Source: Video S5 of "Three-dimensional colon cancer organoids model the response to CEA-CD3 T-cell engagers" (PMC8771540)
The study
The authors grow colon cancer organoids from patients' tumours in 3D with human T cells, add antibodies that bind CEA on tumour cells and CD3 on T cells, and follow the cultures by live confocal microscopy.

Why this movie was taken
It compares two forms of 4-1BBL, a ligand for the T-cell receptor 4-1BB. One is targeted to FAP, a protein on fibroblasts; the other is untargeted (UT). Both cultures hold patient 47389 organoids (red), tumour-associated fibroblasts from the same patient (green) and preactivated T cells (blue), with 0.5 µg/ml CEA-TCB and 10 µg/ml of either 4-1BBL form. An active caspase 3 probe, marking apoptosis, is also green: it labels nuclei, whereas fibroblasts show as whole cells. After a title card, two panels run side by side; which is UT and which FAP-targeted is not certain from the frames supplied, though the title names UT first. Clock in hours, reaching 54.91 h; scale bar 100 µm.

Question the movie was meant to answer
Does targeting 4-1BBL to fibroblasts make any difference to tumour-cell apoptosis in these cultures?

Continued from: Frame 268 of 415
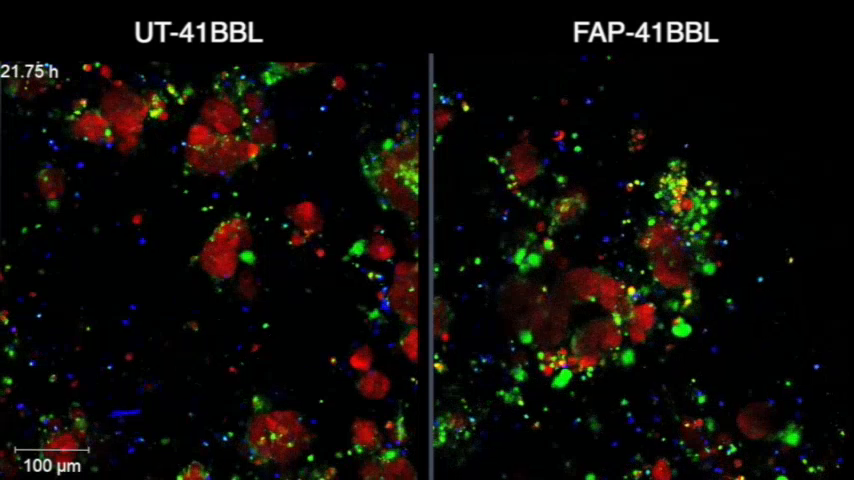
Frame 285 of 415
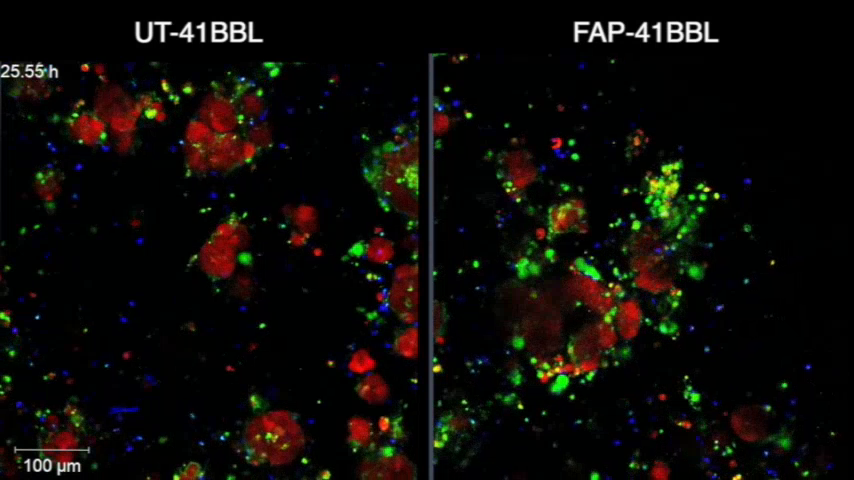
Apoptosis probably continues at the upper end of the FAP culture's damaged organoid. The tumour fragment in the caspase-rich focus loses its separate outline by about 23.4 h and merges into dense overlap, while the lobe beneath thins and breaks up with T cells at its edge. The lower lobe brightens again with a clear outline, so its dimming at 21.75 h was probably focal.

Fibroblasts may also be moving in. Fine strands appear between the focus and the failing lobe from about 23.4 h, and a patch on the lumen-bearing organoid's upper wall becomes an elongated body. These shapes fit spreading stromal cells better than caspase-positive nuclei, and would place any FAP-anchored 4-1BBL against tumour and T cells. At that organoid's shoulder, dots persist between wall and neighbouring lobe, but most tumour tissue holds. The separate caspase-rich patch at the field's lower inner corner also persists.

In UT, the inner-edge organoid's tumour signal is now weakening around its caspase-rich core, and one small outlying organoid gains overlap dots as it fades; both are probably dying. The central, lobed and lower organoids persist. Death still looks heavier in the FAP culture, where overlap covers about 13% of tumour area against about 5% in UT, though fibroblasts lying over tumour add to both figures.

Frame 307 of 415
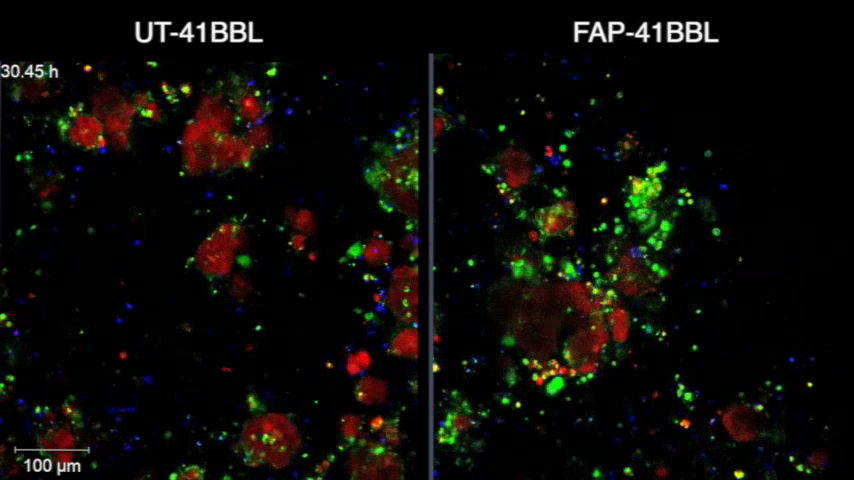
Apoptosis probably tightens around the lumen-bearing organoid in the FAP culture. At the shoulder facing the damaged organoid, overlap bodies multiply from about 27 h and form a cluster against the wall, while tumour material along the lower margin breaks into rounded, caspase-range beads. The rest of the wall stays continuous, so killing there still appears to erode exposed surfaces. The damaged organoid's lower lobe steadily dims and loses its outline, with T cells held at its upper edge; this favours breakdown, though focus drift could contribute.

The strands I read as incoming fibroblasts resolve into separate round bodies by 30.45 h, and the elongated body on the upper wall becomes compact beside T cells. Stromal invasion is therefore less certain: these cells may be rounding, dying or leaving focus.

In UT, the inner-edge organoid keeps losing tumour signal, now down by roughly two fifths from its peak, while the lower organoid barely changes; that contrast points to real loss rather than general fading of the label. The small outlying organoid fades further and bottom-edge tumour tissue turns patchy. The remaining large organoids persist. Death still looks heavier with FAP targeting, at the damaged and lumen-bearing organoids and the lower inner corner.

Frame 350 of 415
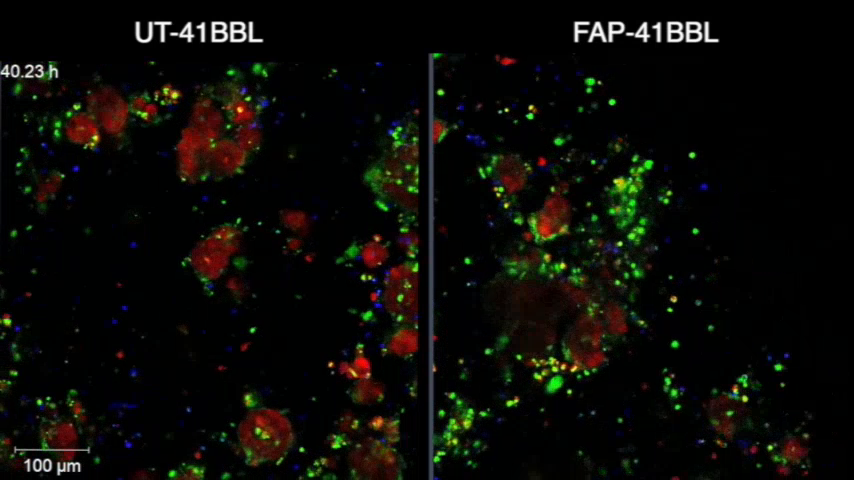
Apoptosis has now probably consumed most of the FAP culture's damaged organoid in this plane. Its last lobe, still outlined at 30.45 h, breaks into grains over the next few hours and is nearly gone by 38.60 h, leaving T cells and compact caspase-range bodies. At the neighbouring shoulder of the lumen-bearing organoid, overlap bodies persist to about 37 h and then thin out as the wall dims. Death followed by dispersal of fragments fits, but the whole organoid fades, so focal drift probably adds to this.

Killing also reaches another site: the outlying organoid, the smooth survivor beside the lost dumbbell, turns grainy and gathers caspase-range dots and T cells at its edge. The tumour body above the lumen-bearing organoid, however, brightens under a thin rim, favouring a fibroblast wrapping it over death.

In UT, a bright pair of small tumour bodies fragments with overlap, and the inner-edge organoid retains less than half its peak tumour signal area; the lobed, central and lower organoids hold. Countable T cells have fallen to well under half their early number in both cultures. T-cell death, departure from the plane or dye loss could each explain that, so continued killing pressure cannot be assumed. Death looks heavier with FAP targeting, though unequal starting fields still confound this.

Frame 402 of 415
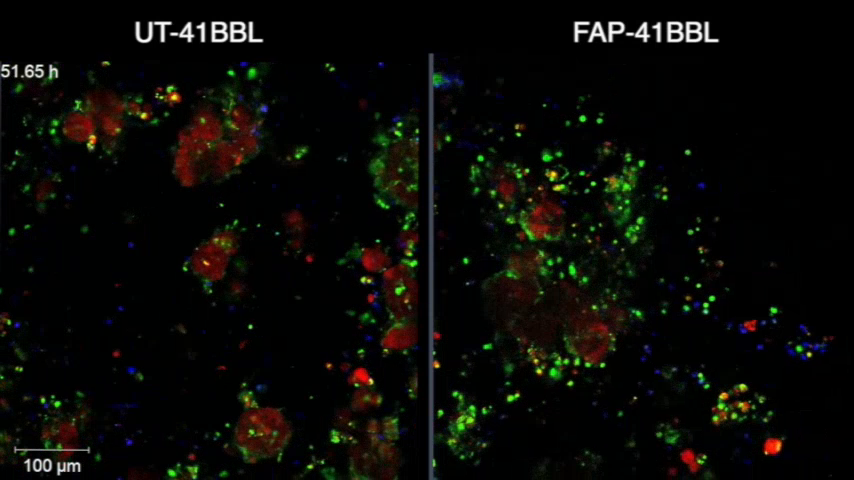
The FAP culture's outlying organoid has probably been killed. Its body is faint and grainy at 41.86 h, caspase-range dots gather over it during the next hours, and from about 45.7 h a cluster of separate beads combining tumour and caspase-range signal occupies the same place and persists. That stepwise change fits apoptotic fragmentation. However, nearby single cells are replaced over the same steps, and a T-cell group with a tumour fragment appears already assembled, so this part of the gel has probably shifted too. Close by, a bright rounded tumour cell gains a caspase-range spot on one side yet stays whole.

The tumour body above the lumen-bearing organoid, which I favoured as surviving, turns patchy by 46–48 h, then dims and shrinks by about a third amid overlap bodies. It is probably dying after all, beneath its fibroblast-like rim. The beads under the lumen-bearing organoid lose tumour signal while compact caspase-range bodies remain, as expected of late apoptotic remnants. One lobe there still holds.

In UT, the inner-edge organoid is now only a dim remnant beneath compact dots and a hazy rim; the central organoid shrinks slightly and small bodies fade, but the lobed and lower organoids persist. Heavier death with FAP targeting spans several sites, yet one field per condition with unequal stroma cannot prove the cause.

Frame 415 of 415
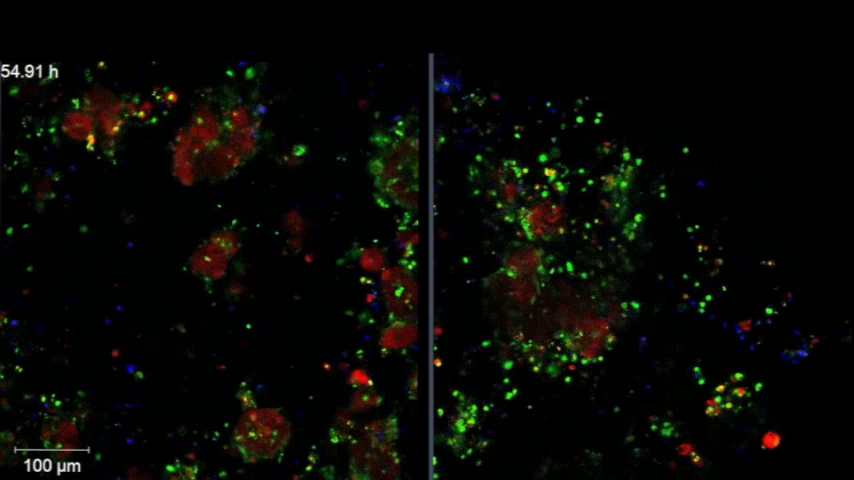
Killing has slowed to late, local erosion. In the FAP culture, the last coherent lobe under the lumen-bearing organoid loses its rounded outline as caspase-range dots gather on its inner side, most clearly from about 53.3 h, so it is probably starting to fail. Another part of that organoid brightens meanwhile, so focus may contribute. The beaded remains of the outlying organoid persist with slightly less tumour signal, as expected of late apoptotic debris, and the fragment held among T cells shrinks in the last hour. Yet a nearby tumour cell stays bright and rounded: it carries a small caspase-range spot on one side until about 53.8 h, which is much weaker at the end. The spot may be a dying neighbour pressed against a survivor, so killing is incomplete even here.

In UT, the lobed, central and lower organoids remain coherent despite scattered caspase-range dots, while the inner-edge organoid stays a dim remnant.

These fields therefore favour more tumour loss with FAP-targeted 4-1BBL, even though the FAP field began with fewer T cells. Fibroblasts presenting the ligand beside the tumour could explain this. The movie shows neither 4-1BB signalling nor replicates, and unequal stroma, shared labelling and the FAP gel's drift leave the cause unproven.

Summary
CEA-TCB can link T cells to CEA-bearing tumour cells and trigger killing; in other work FAP-4-1BBL binds FAP-bearing stroma and costimulates T cells from there (PMC12641798). At the start, T cells were mostly scattered, fibroblasts mostly rounded and organoids intact; the UT field held about 1.7 times more countable T cells. Most T cells moved only a few micrometres per half hour. Small tumour bodies began breaking up within hours. By 10.33 h, caspase-range signal had entered large organoids in both cultures. In UT, the inner-edge organoid built a dense caspase-range core, greatest near 17 h, then lost most of its tumour signal. In the FAP culture, a dumbbell-shaped organoid broke up among T cells between about 12 and 22 h beside an intact neighbour, the multilobed organoid carried a dense focus and was nearly gone by 38.60 h, and that neighbour became beads by about 45.7 h. At 54.91 h several UT organoids remained coherent, while FAP-culture tumour tissue was dim and fragmented.

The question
The movie answers partly. Tumour loss looks heavier with FAP-targeted 4-1BBL. Overlap of tumour and caspase-range signal began near 2% of tumour area in both, then levelled at 5–6% in UT but reached about 18% near 36 h with FAP targeting. Tumour-labelled area fell to about half in UT and a third in the FAP culture. Separate compact caspase-range bodies, however, rose equally, from about 25 to 160 per field, so the difference lies in tumour tissue, not in death of all cells. Apoptosis in UT shows targeting would increase killing rather than permit it. One field per condition and unequal starting cells leave the cause unproven. The FAP gel drifted more than 0.1 mm, carrying tissue through the field, whereas UT barely moved. Tumour label faded in both, and fibroblasts lying over tumour also give overlap.

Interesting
1. In the FAP culture, death mostly starts at small bodies and organoid margins; in two large UT organoids, caspase-range signal gathers inside. Access may limit killing at surfaces, whereas internal signal could be dying cells collected in a lumen. Moderately sure of the pattern, not the cause. Test: volumetric imaging, with T-cell penetration measured against caspase activation, and a culture without CEA-TCB.

2. Large fibroblast bodies become fewer in the FAP culture and UT's strands fade, whereas the group's untreated triple culture shows fibroblasts spread with long processes. Fibroblasts here may be dying as bystanders, which would remove the 4-1BBL anchor, but culture age, dye loss or focus could explain it. Low confidence. Test: a separate caspase colour, plus fibroblast–T-cell cultures without tumour.

3. One small FAP-culture tumour cell stayed intact for hours beside T cells and a flattened fibroblast before gaining caspase-range signal around 12.50 h. Another stayed bright and rounded to 54.91 h despite a caspase-range spot at its side. CEA-low cells resist CEA-TCB in other colorectal organoids (PMC6463631), although this line is classed as CEA-high; apoptosis resistance or T-cell fitness could also explain this. The delay is moderately sure; the cause is speculative. Test: CEA staining of survivors, and calcium and granzyme reporters during contact.

